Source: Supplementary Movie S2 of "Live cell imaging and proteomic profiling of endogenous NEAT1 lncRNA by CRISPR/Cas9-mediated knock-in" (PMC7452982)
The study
The authors use CRISPR/Cas9 to insert a 24-repeat MS2 tag at the far end of the endogenous NEAT1 gene in human HEK293T cells, so that the RNA can be followed in live cells. NEAT1 is the RNA scaffold of paraspeckles, nuclear bodies made of RNA and protein.

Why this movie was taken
To follow NEAT1 and a paraspeckle protein during treatment with 5 µmol/L CPT, a topoisomerase I inhibitor. Red is NEAT1, seen through the MS2-binding protein tdMCP-mScarlet; green is stably expressed GFP-SFPQ, a paraspeckle protein. Single panel, merged channels; confocal z-stacks, shown as maximum-intensity projections. Images are stated to be 15 min apart for 6 h, but the file has 34 frames, so exact timing is unsure; no clock is printed, and whether the first frame precedes drug addition is not stated. Scale bar 10 µm.

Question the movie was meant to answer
Do the distributions of NEAT1 and SFPQ in the nucleus change over time with CPT, and if so how?

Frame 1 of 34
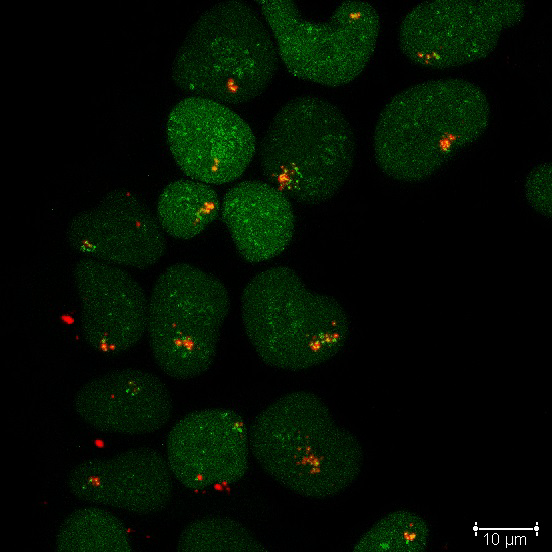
Each nucleus here is filmed for its paraspeckles, bodies built on the long NEAT1 isoform. In other work, NEAT1 is bound by proteins such as SFPQ while it is still being transcribed, so paraspeckles form around its gene and depend on continuing RNA polymerase II activity. Because the MS2 repeats sit at the gene's far end, tdMCP-mScarlet should report only transcripts that have been extended that far. CPT traps topoisomerase I on DNA and stalls elongation, especially on long genes (PMC3806802). The experiment therefore asks where the RNA and its partner protein go when NEAT1 synthesis is hindered.

At this point the paraspeckles look assembled. Most nuclei hold one or two compact NEAT1 clusters made of several small foci, with SFPQ concentrated in or right beside them, although projection can exaggerate overlap. Some SFPQ foci in these clusters carry little NEAT1 signal, perhaps because they are built on RNA from untagged alleles. Most SFPQ is spread through the nucleoplasm as haze and fine specks, consistent with its wider roles in RNA processing, and its level varies between cells. In several nuclei some specks also gather faintly away from NEAT1, in granular patches or broken rings the size of a nucleolus, so SFPQ may already be shifting there. One nucleus lacks an obvious NEAT1 cluster. The bright mScarlet spots outside nuclei are probably aggregated coat protein. Since drug timing is unstated, this is a starting state, not necessarily an untreated one.

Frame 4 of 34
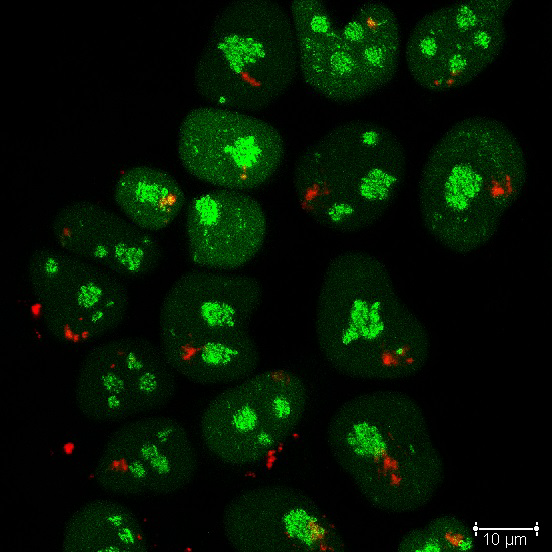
SFPQ is collecting in large, granular compartments and leaving the paraspeckles, while NEAT1 stays behind. The compartments, one to several per nucleus and often lobed, are probably nucleoli, though nothing here marks them. In other work, paraspeckle proteins move next to nucleoli or into caps on them when transcription is blocked (PMC3976330). CPT has therefore probably begun to act: with fewer nascent RNAs to bind, freed SFPQ may find new partners there.

SFPQ gathers in almost every nucleus at the first step; the horseshoe-shaped nucleus lags by a frame. By frame 3 the share of SFPQ held in the compartments has reached its plateau in most nuclei, roughly a third to a half, so the move is nearly complete within two frames. The haze dims at frames 2 and 3 even in the horseshoe nucleus before its compartments appear, then recovers, so that dimming is mostly optical and a large diffuse pool remains. SFPQ foci in the paraspeckles thin out, leaving mostly bare NEAT1. NEAT1's small foci merge into smoother, irregular patches, some beside an SFPQ compartment, suggesting that the RNA outlasts its protein shell. A small, SFPQ-rich nucleus still shows overlap.

In several nuclei, the top one most clearly, SFPQ specks in frame 1 were already clustered where a compartment formed, so the response may have begun by then, or some SFPQ may sit there before any treatment.

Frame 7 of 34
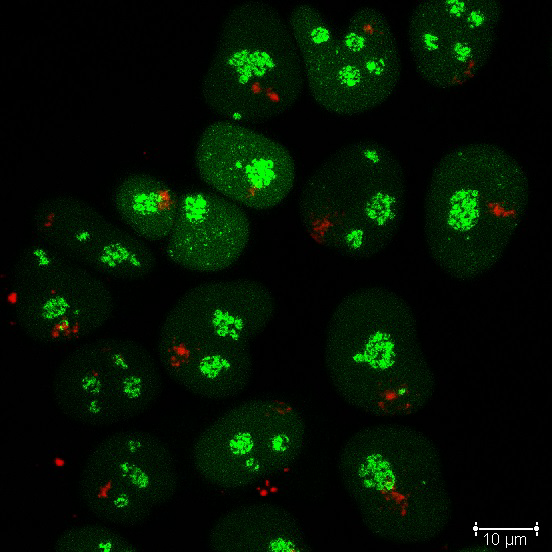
Most paraspeckles finish losing SFPQ, and NEAT1 now begins to loosen as well. In the small SFPQ-rich nucleus and its brighter neighbour, the last mixed foci turn into nearly pure NEAT1 signal over successive frames, so the overlap noted earlier was a delay rather than resistance to the drug. One compact SFPQ spot persists beside NEAT1 in a large nucleus, and a small SFPQ ring overlaps NEAT1 in the left one; each could be a paraspeckle remnant or a small nucleolus.

The smoother NEAT1 patches fray into fainter strands and grains, and the top nucleus's rod separates into two pieces. NEAT1 without its protein shell is probably less cohesive, and decay without full replacement could thin it further. Coat-protein aggregates outside nuclei dim over the same frames, so bleaching or focus contributes to the dimming, but not to the fragmentation.

Inside the presumed nucleoli, SFPQ shifts from fine grains to coarse clumps around dark gaps. This suggests that the nucleolus itself is reorganising, perhaps because CPT also impairs rRNA synthesis, with SFPQ excluded from some subregions. Some nuclei still keep SFPQ specks in the nucleoplasm.

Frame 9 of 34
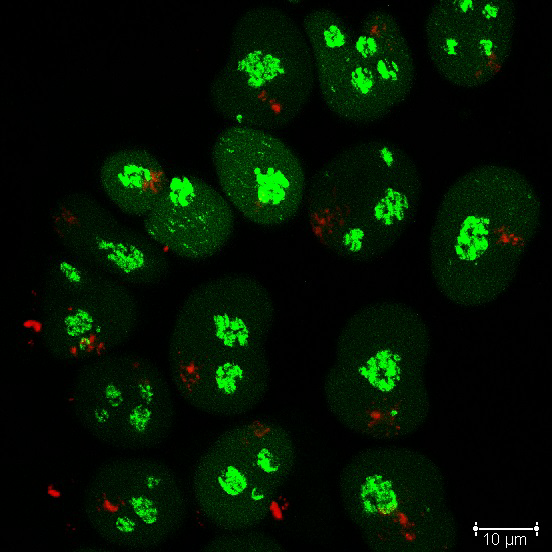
NEAT1 keeps dispersing while SFPQ consolidates in the presumed nucleoli. In several nuclei, patches that were still cohesive spread into clouds of separate, dimmer grains, and the strand in the lower right nucleus breaks into chunks. The grains stay in the same neighbourhood, so the RNA is probably losing the contacts that held it together faster than it diffuses away. The pace varies: the lower left nucleus still holds a compact patch.

SFPQ's fine grains join into thick lobes around dark gaps, and one small compartment becomes a crescent. SFPQ is probably being sorted into one part of a reorganising nucleolus. In the elongated nucleus, the small compartment meets the large one, more likely by overlap in projection than by fusion. In the left nucleus, a small SFPQ ring still overlaps NEAT1; its hollow form suggests a small nucleolus.

The nuclei themselves now look larger: most large ones cover about a third to two thirds more area than at frame 1, with smaller gains in the bright small ones. They are probably flattening or swelling, although a stack that cuts them nearer their middle could add to this. Streaked nucleoplasmic specks probably reflect nuclear movement during the z-stack, not filaments.

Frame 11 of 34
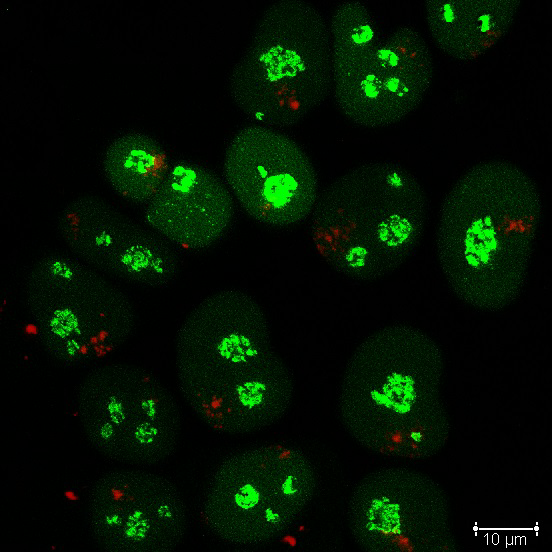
The SFPQ compartments behave more and more like nucleoli, and NEAT1 keeps coming apart beside them. In the left nucleus, the small SFPQ body that overlapped NEAT1 now lies clear of it. In the large nucleus at lower right, the SFPQ spot beside NEAT1 looks larger and lobed without taking on its signal. Both are therefore probably small nucleoli receiving SFPQ rather than surviving paraspeckles. The elongated nucleus again shows separate compartments, as expected if their contact was overlap in projection.

SFPQ's nucleoplasmic specks become sparse in the central SFPQ-rich nucleus, whose main compartment rounds up, as if a remaining pool is still being emptied. Its neighbour keeps some specks, now round, which supports motion as the cause of the earlier streaks.

Not every NEAT1 assembly is loosening: the lower left nucleus keeps a compact patch with only a few stray grains around it, while the three-compartment nucleus's cloud widens. NEAT1 grains still stay grouped locally, perhaps tethered to chromatin or held by remaining contacts.

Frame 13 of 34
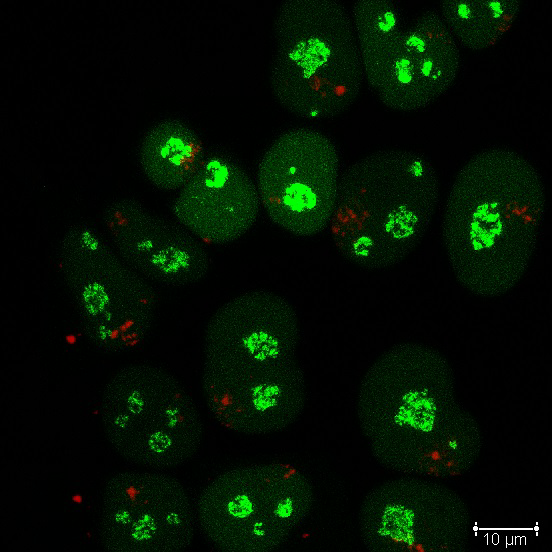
SFPQ is losing more of its nucleoplasmic foci. In the SFPQ-rich nucleus beside the small one, numerous round specks dwindle to a few faint ones over two steps, while the diffuse haze remains. The specks were probably assemblies that needed ongoing RNA synthesis, and this cell has been slower to lose them. In its central neighbour, the rounded compartment becomes lobed with a dark gap, so late-responding nuclei are reaching the coarse SFPQ pattern already seen elsewhere.

NEAT1 loosens unevenly. In the small nucleus, the patch against the SFPQ compartment breaks into grains. The top nucleus instead keeps one compact spot, now standing apart from fainter grains, so some NEAT1 assemblies resist dispersal or are held differently.

In the large lower right nucleus, the SFPQ body beside NEAT1 shrinks again, so its earlier growth was not sustained and its identity as a small nucleolus is less certain.

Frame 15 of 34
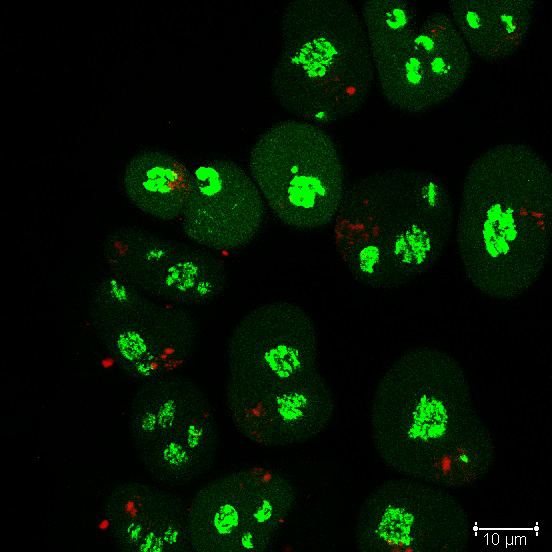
NEAT1's fate differs between nuclei rather than following one course. In the top nucleus, the loose grains thin to faint specks but a compact spot remains, and the central SFPQ-rich nucleus loses most of its small NEAT1 patch. The large lower right nucleus keeps one dense spot as the grains around it blur into haze, and the lower left nucleus also keeps a compact patch. In the nucleus with three separated SFPQ compartments, by contrast, the cloud of grains spreads further without losing signal. NEAT1 overall therefore does not fade in this interval. The grains that thin are probably RNA decaying or dispersing below detection. The persistent spots could be RNA held at its gene or coat-protein aggregates.

SFPQ stays in the presumed nucleoli, with its lobes thickening in the right-hand nucleus. The neighbour of the small nucleus opens its compartment into a crescent, although rotation could contribute. That cell still carries fine nucleoplasmic specks. In the left nucleus, NEAT1 briefly overlaps the small SFPQ body and then lies beside it again, more consistent with projection than renewed binding.

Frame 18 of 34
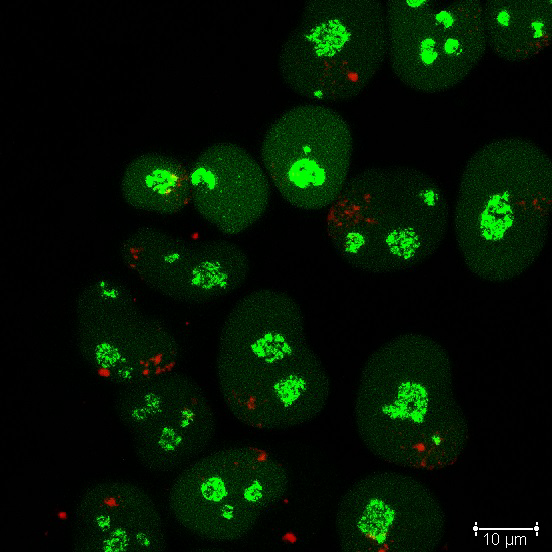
SFPQ's relocation is essentially complete: its share in the presumed nucleoli barely changes over this interval. The nucleus beside the small one still carries a few fine nucleoplasmic specks, about as many as before, so a small set of assemblies outlasts the main move. The lobes look finer and more broken in the elongated and right-hand nuclei, so the coarse pattern is not a fixed endpoint. The elongated nucleus's small right compartment meets the large one and is no longer separate, through fusion or overlap.

NEAT1 keeps fragmenting: the left nucleus's cluster splits into distinct pieces, and the right-hand nucleus's chunks fade to grains. In the large lower right nucleus, grains spread toward the nuclear edge while the dense NEAT1 spot holds, as it does in the top nucleus. NEAT1 overlaps SFPQ at the small nucleus's compartment edge, which may be projection. In the left nucleus, the bright overlap with the main compartment probably comes from an outside coat-protein aggregate that moved across it.

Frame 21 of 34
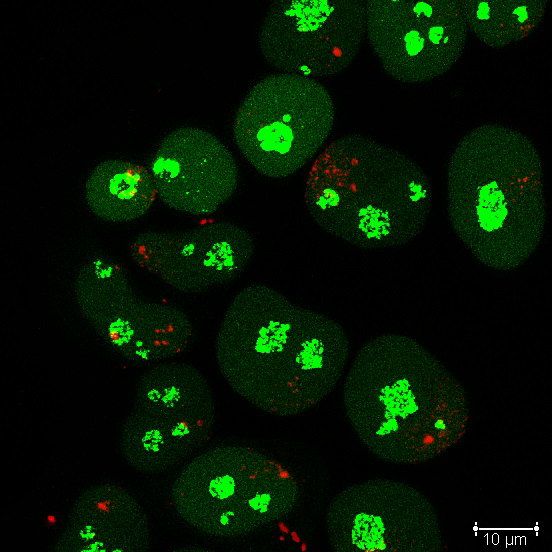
NEAT1 is spreading through local territories while some compact spots hold on. In the nucleus with three separated SFPQ compartments, its chunks break into grains across one end and reach the nearest compartment; the typical distance of the signal from its centre has grown from about 1 µm at frame 4 to nearly 3 µm. The left nucleus's pieces shrink into separate dots, and the large two-compartment nucleus's patch thins into dots. The large lower right nucleus still has its dense NEAT1 spot amid a widening cloud of grains. Such spots could be RNA retained at its gene or coat-protein aggregates. SFPQ haze brightens in most nuclei over the same frames, so easier detection probably adds to the number of grains seen.

SFPQ remains in the presumed nucleoli, where fine grains gather again into thicker lumps, notably in the elongated nucleus; its texture therefore fluctuates. The small nucleus's compartment opens around a dark centre, with NEAT1 overlap persisting at its edge, making chance projection less likely but not proving binding. Its neighbour keeps a few distinct nucleoplasmic specks with no clear gain or loss, perhaps assemblies supported by residual transcription.

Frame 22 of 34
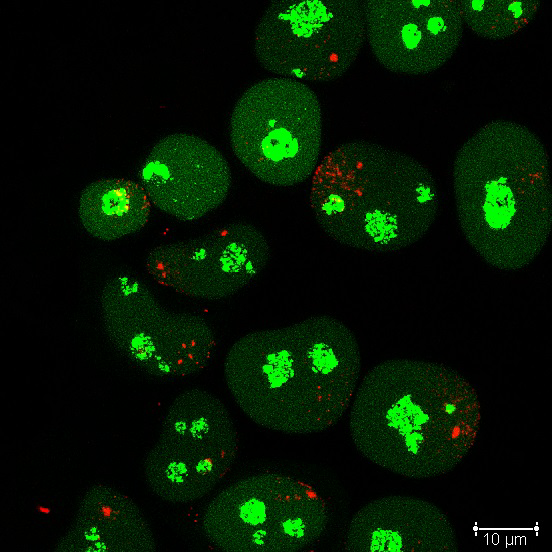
The nuclei shift and turn over this step while the drug response itself barely advances, and the new viewpoints test which overlaps are real. Lower-left nuclei move by several micrometres and upper ones much less, so the cells are probably moving rather than the stage drifting. In the curved left nucleus, the bright NEAT1 spot over the main SFPQ compartment disappears, supporting projection of an outside aggregate. The elongated nucleus gains a similar spot at its edge, probably the aggregate that lay just outside it. Its small SFPQ body again protrudes from the large compartment, so the possible fusion raised at frame 18 was probably overlap.

By contrast, NEAT1 still overlaps the small nucleus's SFPQ compartment, making contact there more plausible. In the two-compartment nucleus, its faint patch separates into scattered dots, continuing the dispersal. Dense spots persist in the top and large lower right nuclei. SFPQ stays in the presumed nucleoli; the central nucleus's compartment shows a dark centre, through reorganisation or rotation.

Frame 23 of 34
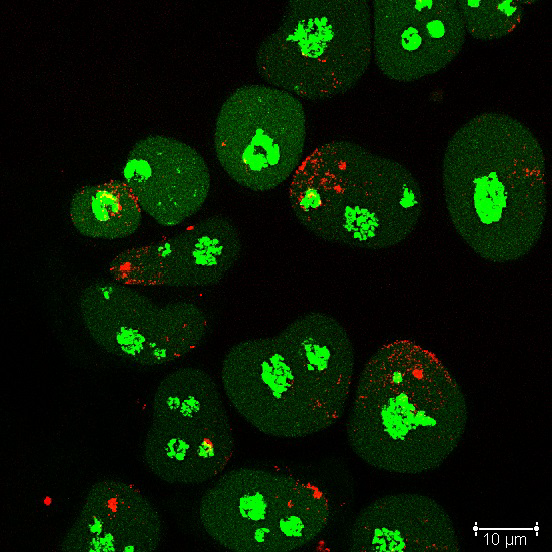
NEAT1's apparent burst of spreading here is mostly a change in detection, but one of its most durable spots does disappear. The mScarlet background rises sharply for this one frame, outside nuclei as well as inside, and faint grains appear in almost every nucleus at once, so the extra grains along rims and inside nuclei cannot be read as sudden RNA release. They do show that dim NEAT1 already lies well beyond the visible clusters, including along the rim of the large lower right nucleus.

The top nucleus loses its dense NEAT1 spot, leaving only fine grains. Its small SFPQ body nearly vanishes too, so that region probably turned or left the imaged depth, and the loss cannot simply be read as RNA decay. In the large lower right nucleus, the dense spot and neighbouring SFPQ body swing round together, showing that the nucleus rotated with its contents in place. The curved left nucleus's dots shrink to faint fragments despite the easier detection.

SFPQ remains in the presumed nucleoli, and the central nucleus's dark centre persists through movement, favouring reorganisation. NEAT1 again overlaps the small nucleus's compartment and one compartment in each of two others, so contact looks plausible, though projection still prevents proof.

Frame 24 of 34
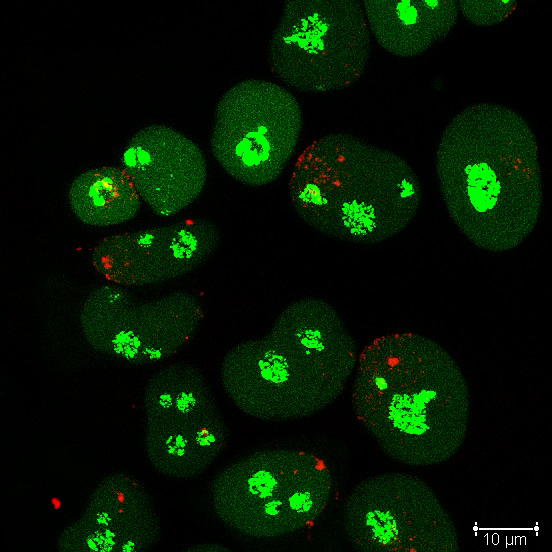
NEAT1 returns to about the amount seen two frames ago, so this step shows no clear loss or gain of RNA. The mScarlet background drops back to its usual level and the faintest grains drop out with it in most nuclei, including the top, right-hand and two-compartment ones. The two-compartment nucleus keeps only a few specks of its scattered dots, and the top nucleus keeps fewer grains than before its spot vanished, so some thinning there may be real or due to depth. Denser clouds stay in the three-compartment, elongated and large lower right nuclei.

The large lower right nucleus turns further, carrying its dense NEAT1 spot, small SFPQ body and main compartment's lobe round together. Its rim grains are sparser but still follow the nuclear edge.

SFPQ remains in the presumed nucleoli, where solid lumps open into finer grains and gaps in several nuclei, again suggesting a changeable internal organisation. The compartment of the small nucleus's neighbour becomes two-lobed. NEAT1 still overlaps the small nucleus's compartment despite its movement, keeping contact plausible but unproven.

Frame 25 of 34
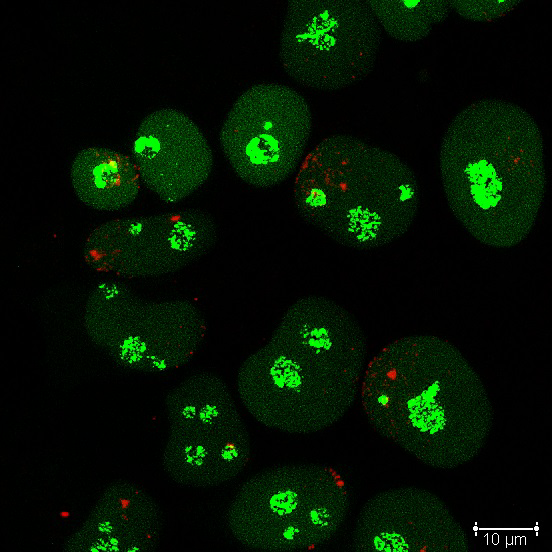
Most of the dimming at this step is shared and probably optical, while NEAT1's compact assemblies stay in place. NEAT1 grains thin in the large lower right nucleus, around an unchanged dense spot, and in the nucleus with three separated SFPQ compartments. SFPQ haze weakens by about a fifth in most nuclei, and a coat-protein aggregate outside the cells dims as well. RNA decay may add to this but cannot be singled out. In the bottom nucleus, interior NEAT1 specks disappear and the patch at the edge becomes a short row of grains along the rim, through break-up or a turn of the nucleus.

NEAT1 stays at the compartment edge in the small nucleus and the four-compartment nucleus although both move. Repeated overlap at the same site favours lasting contact, perhaps RNA retained beside the nucleolus.

SFPQ remains in the presumed nucleoli. The central nucleus's compartment forms a clear ring, with the small SFPQ body separate beside it. That body has also lain apart in most earlier frames, so its attachment at frame 24 was probably overlap in projection, and it is probably a separate small nucleolus.

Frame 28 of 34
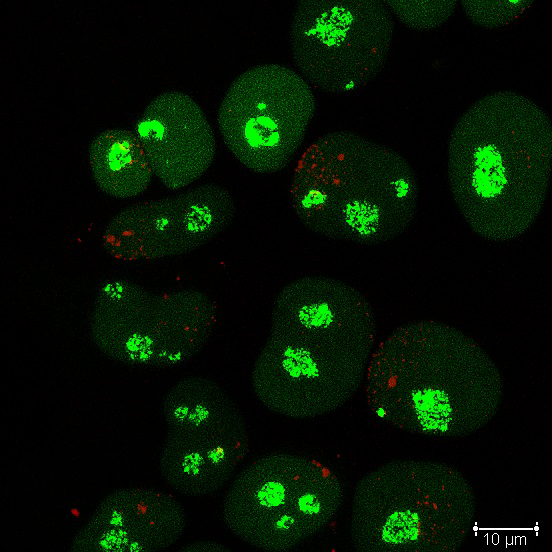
NEAT1 stays scattered, and its visible amount dips and recovers with imaging rather than falling steadily. The mScarlet background and the SFPQ haze both rise at frame 27, when the nucleus with three separated SFPQ compartments again shows a broad cloud of grains and the curved nucleus gains dots that then partly fade. The right-hand nucleus keeps only a few specks, consistent with decay there. In the top nucleus, the small SFPQ body that vanished at frame 23 comes back into view, but only a faint NEAT1 dot appears in the region where the dense spot had been. Much of that spot's RNA or aggregate has therefore probably been lost, not just moved out of depth.

The bright mScarlet spot at the elongated nucleus's edge crosses about 10 µm, passing both SFPQ compartments before joining the NEAT1 grains at the far end. Such independent travel fits an aggregate outside the nucleus, not RNA held at its gene.

SFPQ remains in the presumed nucleoli, which still rearrange as nuclei roll: the large lower right nucleus's small body reaches the rim and its main compartment's lobe disappears from view. NEAT1 still overlaps compartment edges in the small, three-compartment and four-compartment nuclei, keeping contact plausible.

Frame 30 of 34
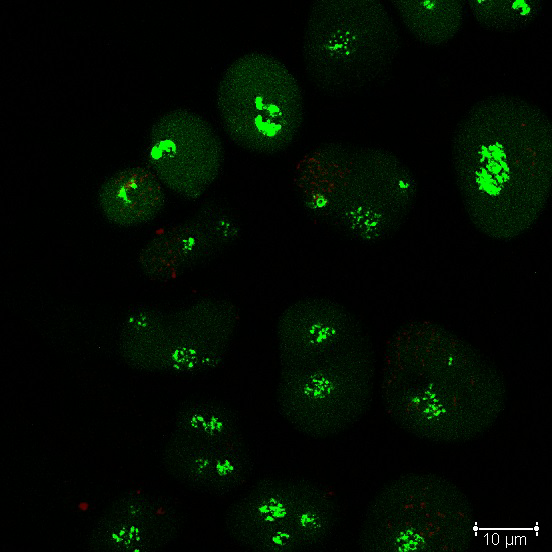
Most of the apparent loss this interval probably comes from optics rather than from a new drug effect. SFPQ haze, SFPQ compartments and NEAT1 dim together in many nuclei, especially lower in the field, and nuclear outlines soften, as expected if the z-stack no longer spans whole nuclei. A coat-protein aggregate outside the cells dims too, which RNA decay cannot explain. SFPQ's shift from packed lobes to sparse foci therefore cannot be read as nucleolar breakdown. Where nuclei stay bright, the compartments still rearrange: the central nucleus's ring opens into a chain of lobes close to its small SFPQ body, through reorganisation or rotation.

The large lower right nucleus loses its rim SFPQ body at frame 29 and its long-lived NEAT1 spot, already dimmed, at frame 30, so a depth change or rotation explains this better than RNA decay alone. NEAT1 stays beside SFPQ in the small and three-compartment nuclei. In the four-compartment nucleus the overlap fades to a trace and then out, which is uninformative while everything there is dim. The elongated nucleus's mScarlet spot now lies at or just beyond its edge, again fitting an outside aggregate.

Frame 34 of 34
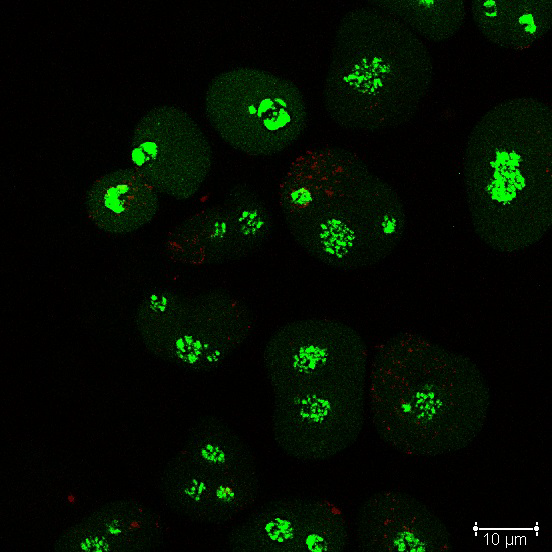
SFPQ stays in its presumed nucleolar compartments to the end, while NEAT1 remains scattered and no SFPQ-coated paraspeckles re-form. The sparse compartments refill into dense lobes as nuclear outlines sharpen, supporting frame 30's optical explanation, although the SFPQ haze stays well below its frame 28 level. The central nucleus's chain reads as a ring again, so rotation probably explains much of its change.

NEAT1's visible cloud still depends on imaging. At frames 32 and 33 it shrinks to a thin arc along the rim and a few chunks in the three-compartment nucleus and nearly vanishes in the large lower right one; grains return in both at frame 34, when the mScarlet background also rises. Some grains may lie near the nuclear surface, inside or just outside the envelope, but easier detection is enough to explain much of their return. A coat-protein aggregate outside the cells ends at less than half its frame 28 brightness, so fading cannot be equated with RNA decay.

NEAT1 reappears at the same edge of the four-compartment nucleus's SFPQ body from frame 31 on, so contact there looks lasting though unproven. In the three-compartment nucleus overlap mostly shrinks with the cloud, and the small nucleus's NEAT1 still sits in its compartment's notch. The lower right nucleus's dense NEAT1 spot does not return, so real loss is now more plausible, though unproven.

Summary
NEAT1 scaffolds paraspeckles, and in other work its association with SFPQ depends on continuing transcription, which CPT impairs. Frame spacing is uncertain: about 15 min as stated, which matches the clocks in the paper's other two movies, or 11 min if 34 frames span 6 h.

At frame 1, SFPQ is spread through the nucleoplasm and concentrated at compact NEAT1 clusters, with faint patches already visible in several nuclei where compartments will form. Within one frame it gathers in large compartments, probably nucleoli, in almost every nucleus. By frame 3 (about 20–30 min) they hold roughly a third to a half of the nuclear SFPQ signal in most nuclei, a share that then changes little except when imaging dims; a diffuse pool remains. NEAT1 stays behind, increasingly bare. Most remaining shared foci lose SFPQ by frame 7 (65–90 min), as NEAT1 begins to loosen. The larger nuclei also cover about a third to two thirds more area by frame 9, probably by flattening or swelling. From frames 9 to 25 (about 1.5–6 h), NEAT1 patches break into dimmer grains, at different rates between cells, with a few dense spots persisting in the top (to frame 22), large lower right (to 29) and lower left nuclei. SFPQ's texture in its compartments keeps changing. By frame 34 (6–8.25 h), NEAT1 remains as scattered grains and sparse patches, without visible paraspeckle recovery. Late NEAT1 loss is hard to measure, because detection changes between frames (up at 23, 27 and 34, down from 29) and aggregates outside the cells dim too.

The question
Yes, both distributions change, and they separate. SFPQ moves from paraspeckles and part of the nucleoplasmic pool into a few large compartments (mostly frames 1–3), then stays there through frame 34. NEAT1 does not follow: its clusters lose SFPQ, then loosen and fragment (from frame 7). In the three-compartment nucleus its spread grows steadily from about 1 to 3 µm. It ends mostly as scattered grains.

The movie answers clearly for SFPQ redistribution and its separation from NEAT1, but only partly for NEAT1's fate. Dispersal, decay, bleaching and depth changes cannot be fully separated, especially in frames 23–34. Overlap with SFPQ compartments could be contact or projection; it is most persistent in the small and four-compartment nuclei. Nucleoli are unmarked, and this movie alone cannot attribute the changes to CPT. In the paper's other six-hour movie of the same kind, probably of untreated cells, NEAT1 and SFPQ stay together as compact foci and no such compartments build up, which supports a drug effect.

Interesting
1. The nucleus beside the small one lacks an obvious NEAT1 cluster at frame 1, yet its SFPQ relocates too. Relocation may therefore not require release from NEAT1. Confidence is moderate, because untagged NEAT1 would be invisible. Test: CPT in NEAT1-knockout cells, with a nucleolar marker.

2. Late NEAT1 grains often follow the nuclear rim, strikingly at frames 23 and 24 in the large lower right nucleus. RNA could be spreading along peripheral chromatin or leaving the nucleus, or the grains could be free coat-protein aggregates. Confidence is high for the pattern, low for its cause. Test: RNA FISH against NEAT1's two ends and MS2, with lamin staining and unprojected stacks.

3. SFPQ-rich nuclei tend to have dense, lobed compartments, and dimmer nuclei granular ones (frames 21 and 34). SFPQ dose may affect packing, or brightness may hide gaps. Confidence is low to moderate. Test: titrate GFP-SFPQ, image endogenous SFPQ at high resolution with nucleolar subregion markers, and measure exchange by FRAP.

